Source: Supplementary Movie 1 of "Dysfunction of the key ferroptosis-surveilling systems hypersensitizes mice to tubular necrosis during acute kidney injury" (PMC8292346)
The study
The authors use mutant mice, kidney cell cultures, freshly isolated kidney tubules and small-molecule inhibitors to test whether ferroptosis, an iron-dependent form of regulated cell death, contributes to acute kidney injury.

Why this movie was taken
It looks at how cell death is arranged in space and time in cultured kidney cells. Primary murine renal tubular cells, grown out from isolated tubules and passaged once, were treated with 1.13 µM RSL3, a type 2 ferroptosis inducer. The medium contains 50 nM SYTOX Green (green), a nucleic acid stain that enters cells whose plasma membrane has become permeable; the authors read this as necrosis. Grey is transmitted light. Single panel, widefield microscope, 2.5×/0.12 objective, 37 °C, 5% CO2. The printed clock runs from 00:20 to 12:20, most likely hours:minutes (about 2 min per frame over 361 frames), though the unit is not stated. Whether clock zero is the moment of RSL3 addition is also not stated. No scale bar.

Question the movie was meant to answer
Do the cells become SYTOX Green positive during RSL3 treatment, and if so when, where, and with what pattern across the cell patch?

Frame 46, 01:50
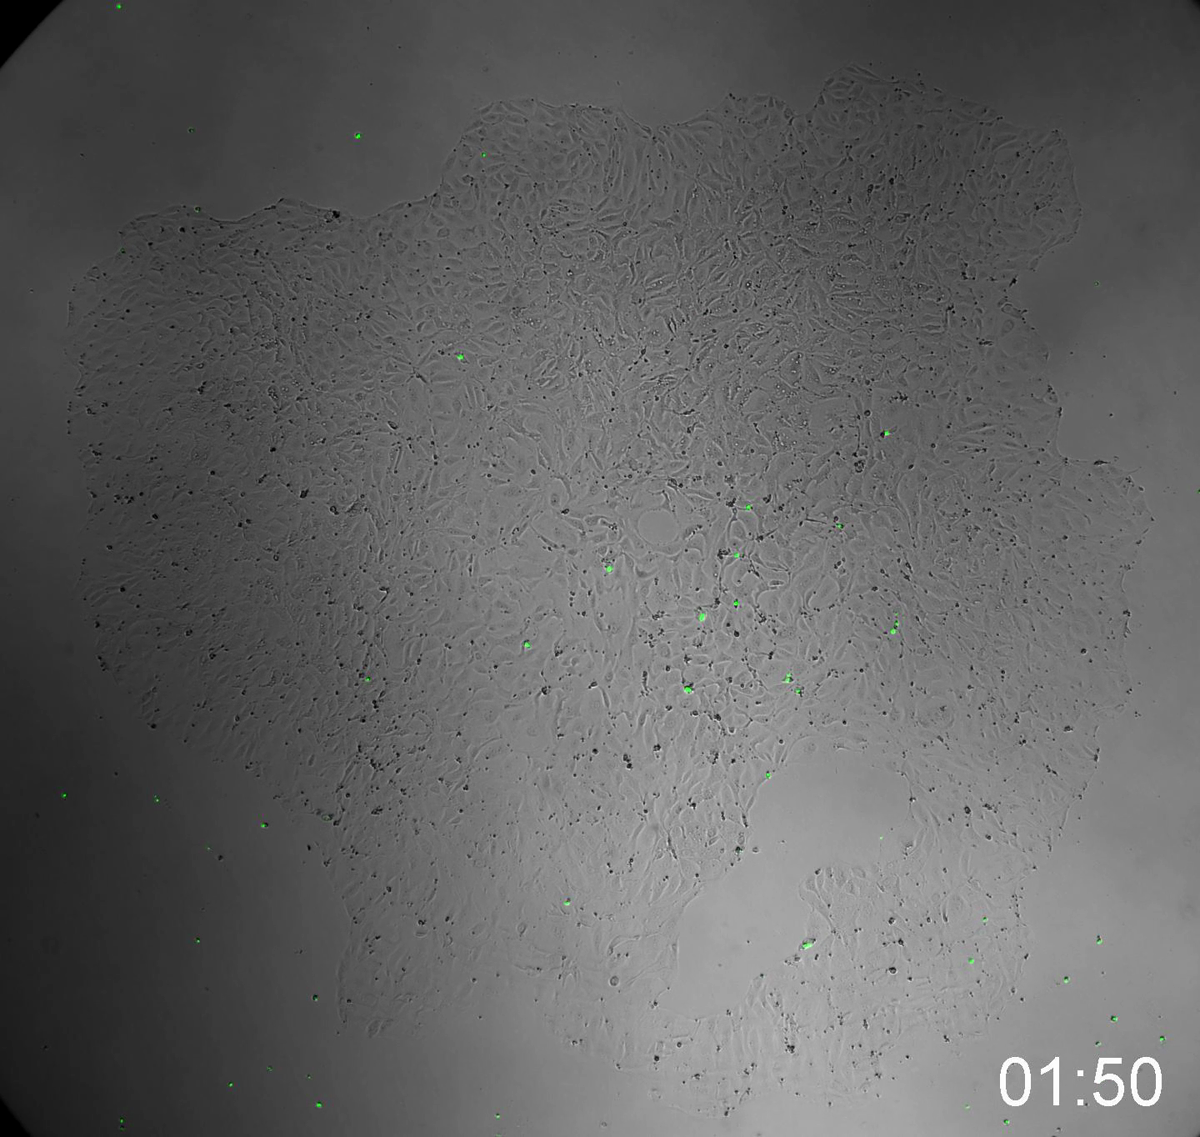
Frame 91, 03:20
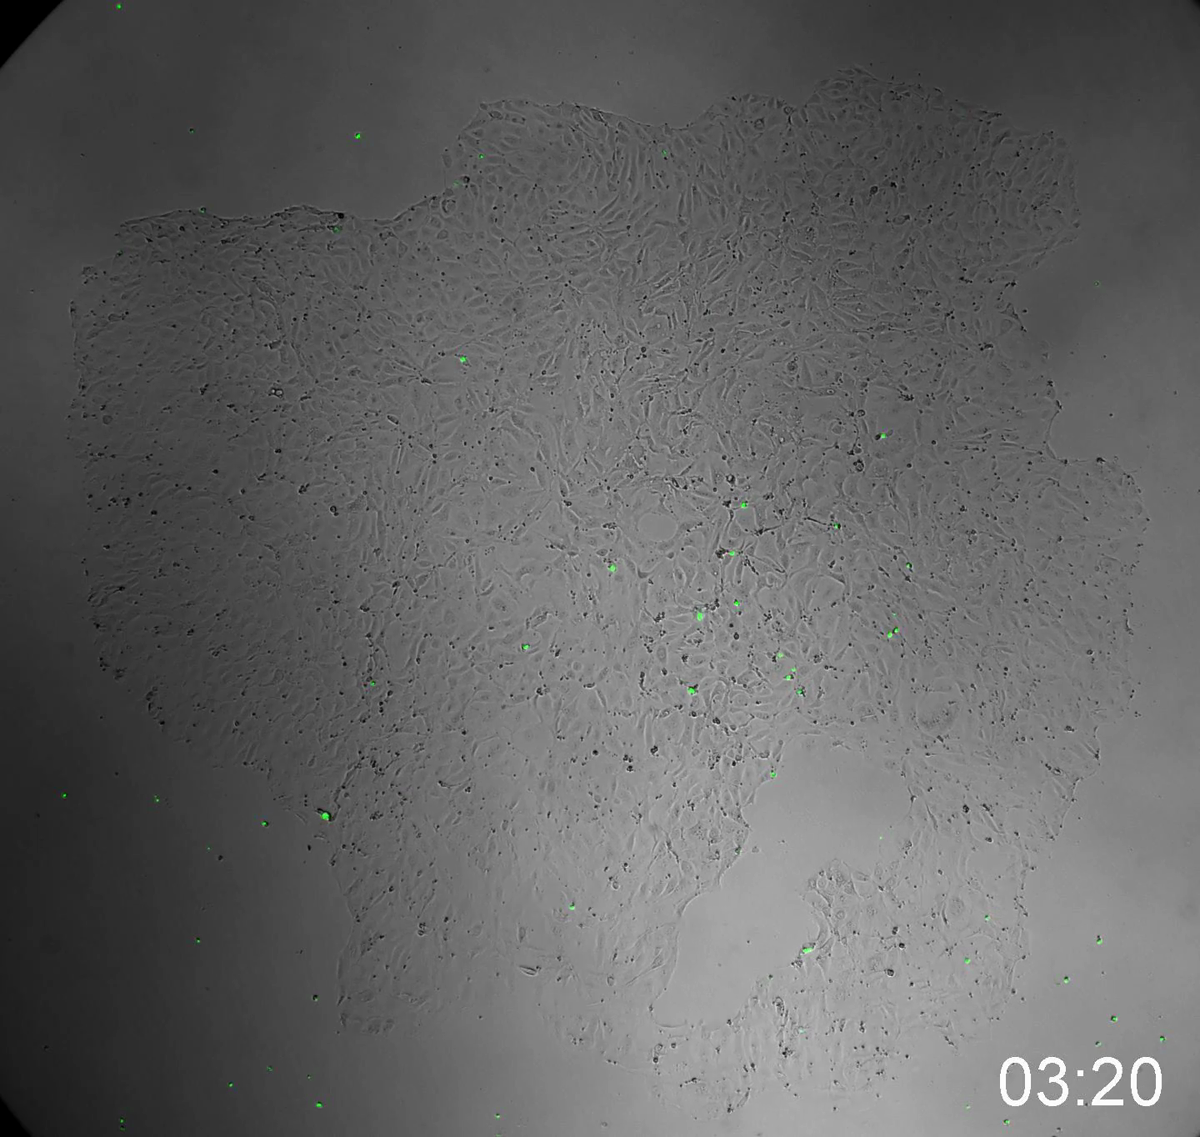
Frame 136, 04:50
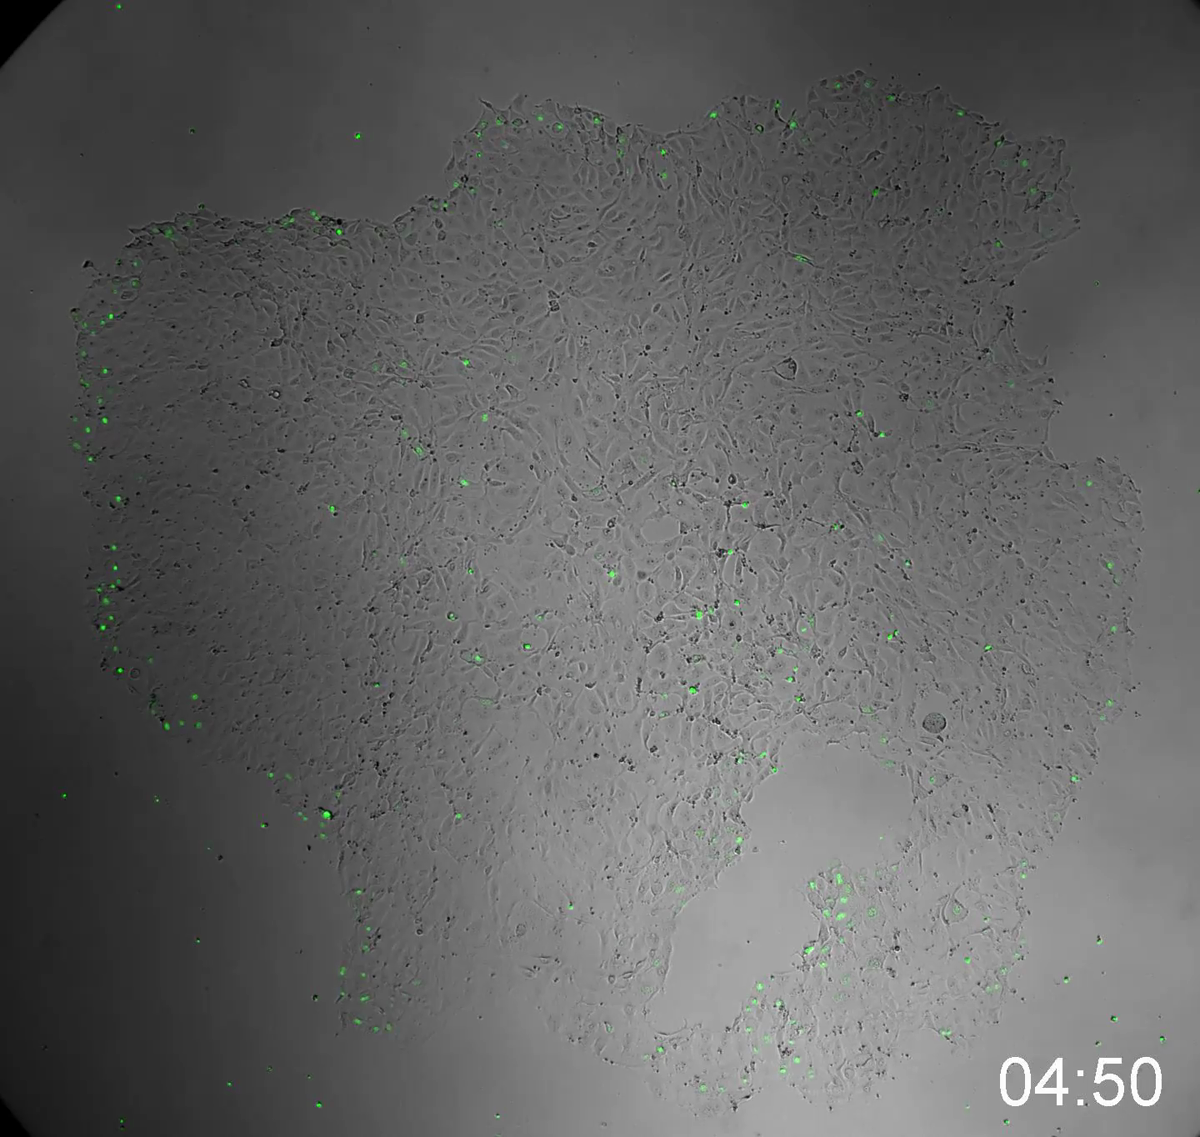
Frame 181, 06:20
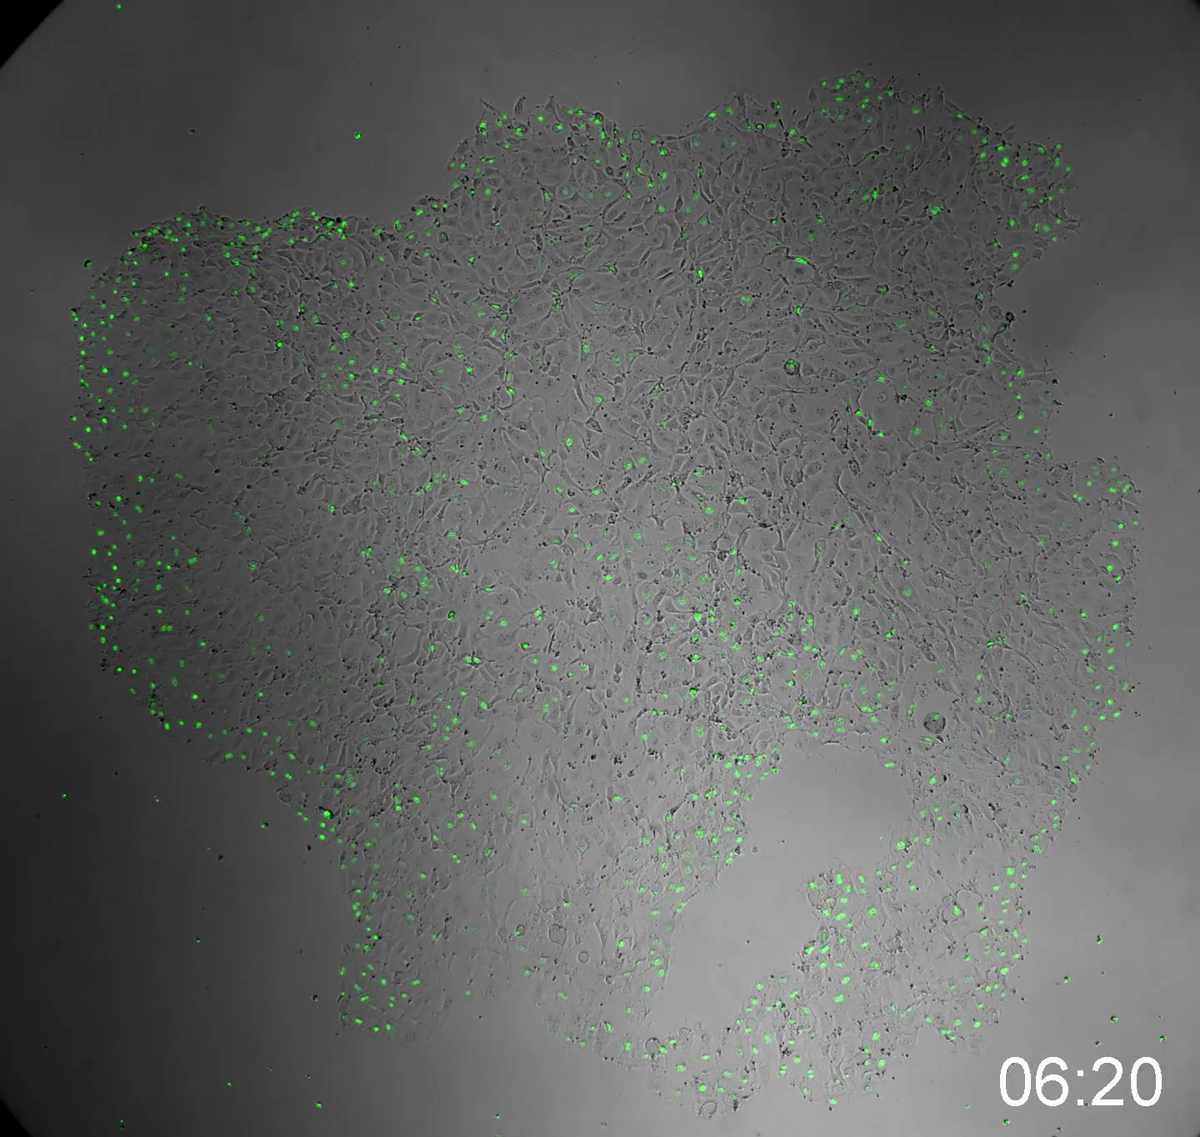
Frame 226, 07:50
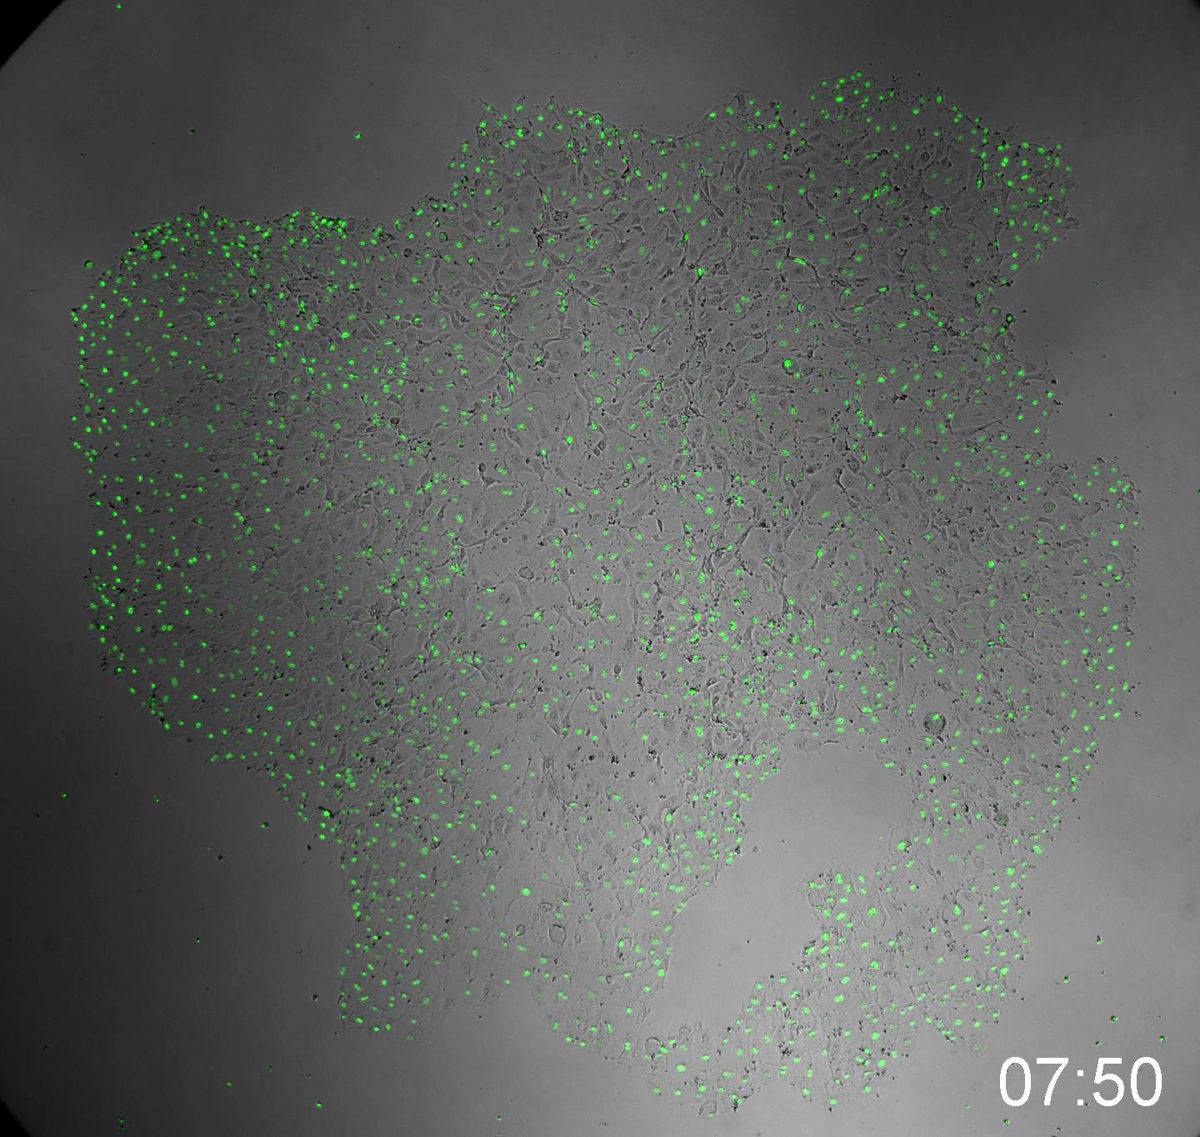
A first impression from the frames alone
Several unconnected free borders start dying within the same hour, before most of the interior. Seen: SYTOX-positive cells first line the left margin, upper edge and gap tongue, and the right border follows about an hour later. Most of the sheet still excludes dye. Inference: starts this far apart cannot come from one travelling front, so a free edge itself probably lowers the ferroptotic threshold. Candidates are loss of contact restraint on YAP, stretch or lamellar tension, or exposure of basolateral membrane that a sealed epithelium shields from the medium. The polarity and access explanation predicts that junction opening would abolish the edge bias even at constant density.

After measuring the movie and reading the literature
Dying kidney cell sheet fails first at edges
In one movie of one patch of cultured mouse kidney cells given the ferroptosis inducer RSL3, cells close to a free border took up a death dye a median of about 1.8 hours before cells deep inside (645 border and 1,703 deep cells), and why the border dies first was not tested.

This is one movie of one patch, without an untreated or ferrostatin-treated sheet, without fresh-cut edges and without any marker of YAP, junctions or lipid peroxidation. So an order of death can be measured here, but not its cause.

The order is clear. I timed SYTOX entry in 2,785 of 2,810 nuclei. The 645 cells within 30 px of a border turn positive a median of 1.77 h before the 1,703 cells deeper than 60 px (interval 1.48–2.03). The lead is positive in 24 of 24 sectors and under three threshold rules. Of the first 148 deaths after frame 90, 107 lie in the rim, which holds 23% of cells. Cells dead before frame 90 show no edge preference. The first reader's observation is confirmed, with corrections: left, upper and right margins are one contour, only the gap is a separate border, and the right side lags by about 0.7 h.

A single front is unlikely. The left margin and gap tongue, some 830 px apart, start 12 min apart, and delay stops rising beyond 60–80 px. But starts grade from left to right, 41 of the 148 early deaths are outside the rim, and neighbours die closer in time than chance. Many starts that each spread locally therefore remain possible, as does shared local state. Distance explains only part of the timing (rho 0.36–0.40).

Why the edge? Crowding does not explain it: density has no residual association with onset. Contact loss acting through YAP is a lead, because sparse or YAP-high cancer cells are RSL3-sensitive. Evidence from other cells conflicts: in HeLa, sensitivity rises with density until full confluence, and gaps alone did not raise ROS in RPE cells. Border shape weakly favours a supply gradient, and retraction accompanies death at one margin. The one clear interior hole shows no significant early ring (n=9 and n=5), which is too few to decide but does not support the idea that any free edge is enough.

The source prints this movie as hourly stills in Fig. 4A and calls it non-random and wave-like, without an edge measurement in the passages I read. Fig. S10A was read as a legend only. Nearest opened work compares wells of different density (PMC8717939); what is left as new is the edge-first order inside one primary tubular sheet. The decisive test is stencil edges with and without ferrostatin.

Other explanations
1. One travelling death wave. Against: distant starts 12 min apart and a depth profile that saturates. For: neighbours die closer in time than a depth-matched shuffle (98.4 vs 109.6±0.7 min); early interior deaths cluster (17% of nearest neighbours also early vs 6.9±1.4%, 118 cells); starts grade from left to right. As sole cause ~7%; local spread as an added component ~60%. Shared local state would give the same statistics.

2. Lower density at the margin. Against: partial rho of density 0.01, lead in 3 of 3 density terciles; the folded upper-left edge is early. ~5%. Density comes from final SYTOX nuclei, not live cell area.

3. Supply or depletion gradient (RSL3, oxygen, cystine, secreted antioxidants). Among 645 rim cells, occupancy and onset correlate weakly in the predicted direction: rho 0.03, 0.10, 0.11, 0.07 at 20, 40, 80, 160 px; p 0.38, 0.008, 0.007, 0.08, ignoring spatial correlation. Not excluded, ~20%.

4. Tension, leader-cell state or retraction. The upper-left margin thickens and shrinks before or during early death; cause and effect not separable. ~20%.

5. Dye or drug access through exposed basolateral membrane. Equal rise time and visible swelling with staining argue against dye access alone; no barrier measurement. ~8%.

6. RSL3-independent edge loss or phototoxicity. No edge enrichment of dead cells before frame 90; Fer-1 reverses LDH release at 14 h in the paper (n=2, Fig. 4C), without spatial information. An untreated sheet is missing. ~8%.

7. Imaging artefact. 3 of 3 threshold rules agree and final brightness by depth is similar. ~2%.

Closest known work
Nearest opened: PMC8717939 (in passages). Sparse liver cancer cells are RSL3-sensitive and confluent ones resistant through YAP–ALOXE3. Same: less contact, more ferroptosis. Differs: compares whole wells of different density. Left as new here: a measured edge-first order inside one primary tubular sheet that persists at equal local density, in one movie.

PMC8292346 (source, in passages): same movie, called wave-like; edge-first order not described in what I read.
PMC11639682 (in passages): ferroptotic trigger waves at 5.5 µm/min from random or light-induced starts; gaps alone did not raise ROS.
PMC12373837 (in passages): YAP/TAZ-high lung cancer cells are RSL3-sensitive; YAP/TAZ-low neighbours protect through GCH1/BH4; no edge map in the passages read.
PMC11947162 (in passages): spread through membrane contacts; HeLa sensitivity rises with confluence, then is lost at 100%; partly opposite to contact protection.
PMC13440254 (review, in passages): propagation models; no free-edge start in the passages returned.
PMC6697195 (NF2–YAP paper from memory): not in the open collection, unread.

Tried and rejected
Local density as driver: no effect at constant distance. Edge enrichment of pre-existing dead cells: none. Border-shape test: weak, scale-dependent. Interior holes: of six automatic candidates only (658,528) is a clear hole; 0 of 6 differed significantly from surroundings (n=4–8 each, p 0.065–0.69; medians earlier in 4, later in 2), so it gives no support and no refutation. Physical scale: no scale bar, 4.4 µm/px is assumed. Last literature search refused, so absence from print is not established; several searches returned mostly irrelevant papers.

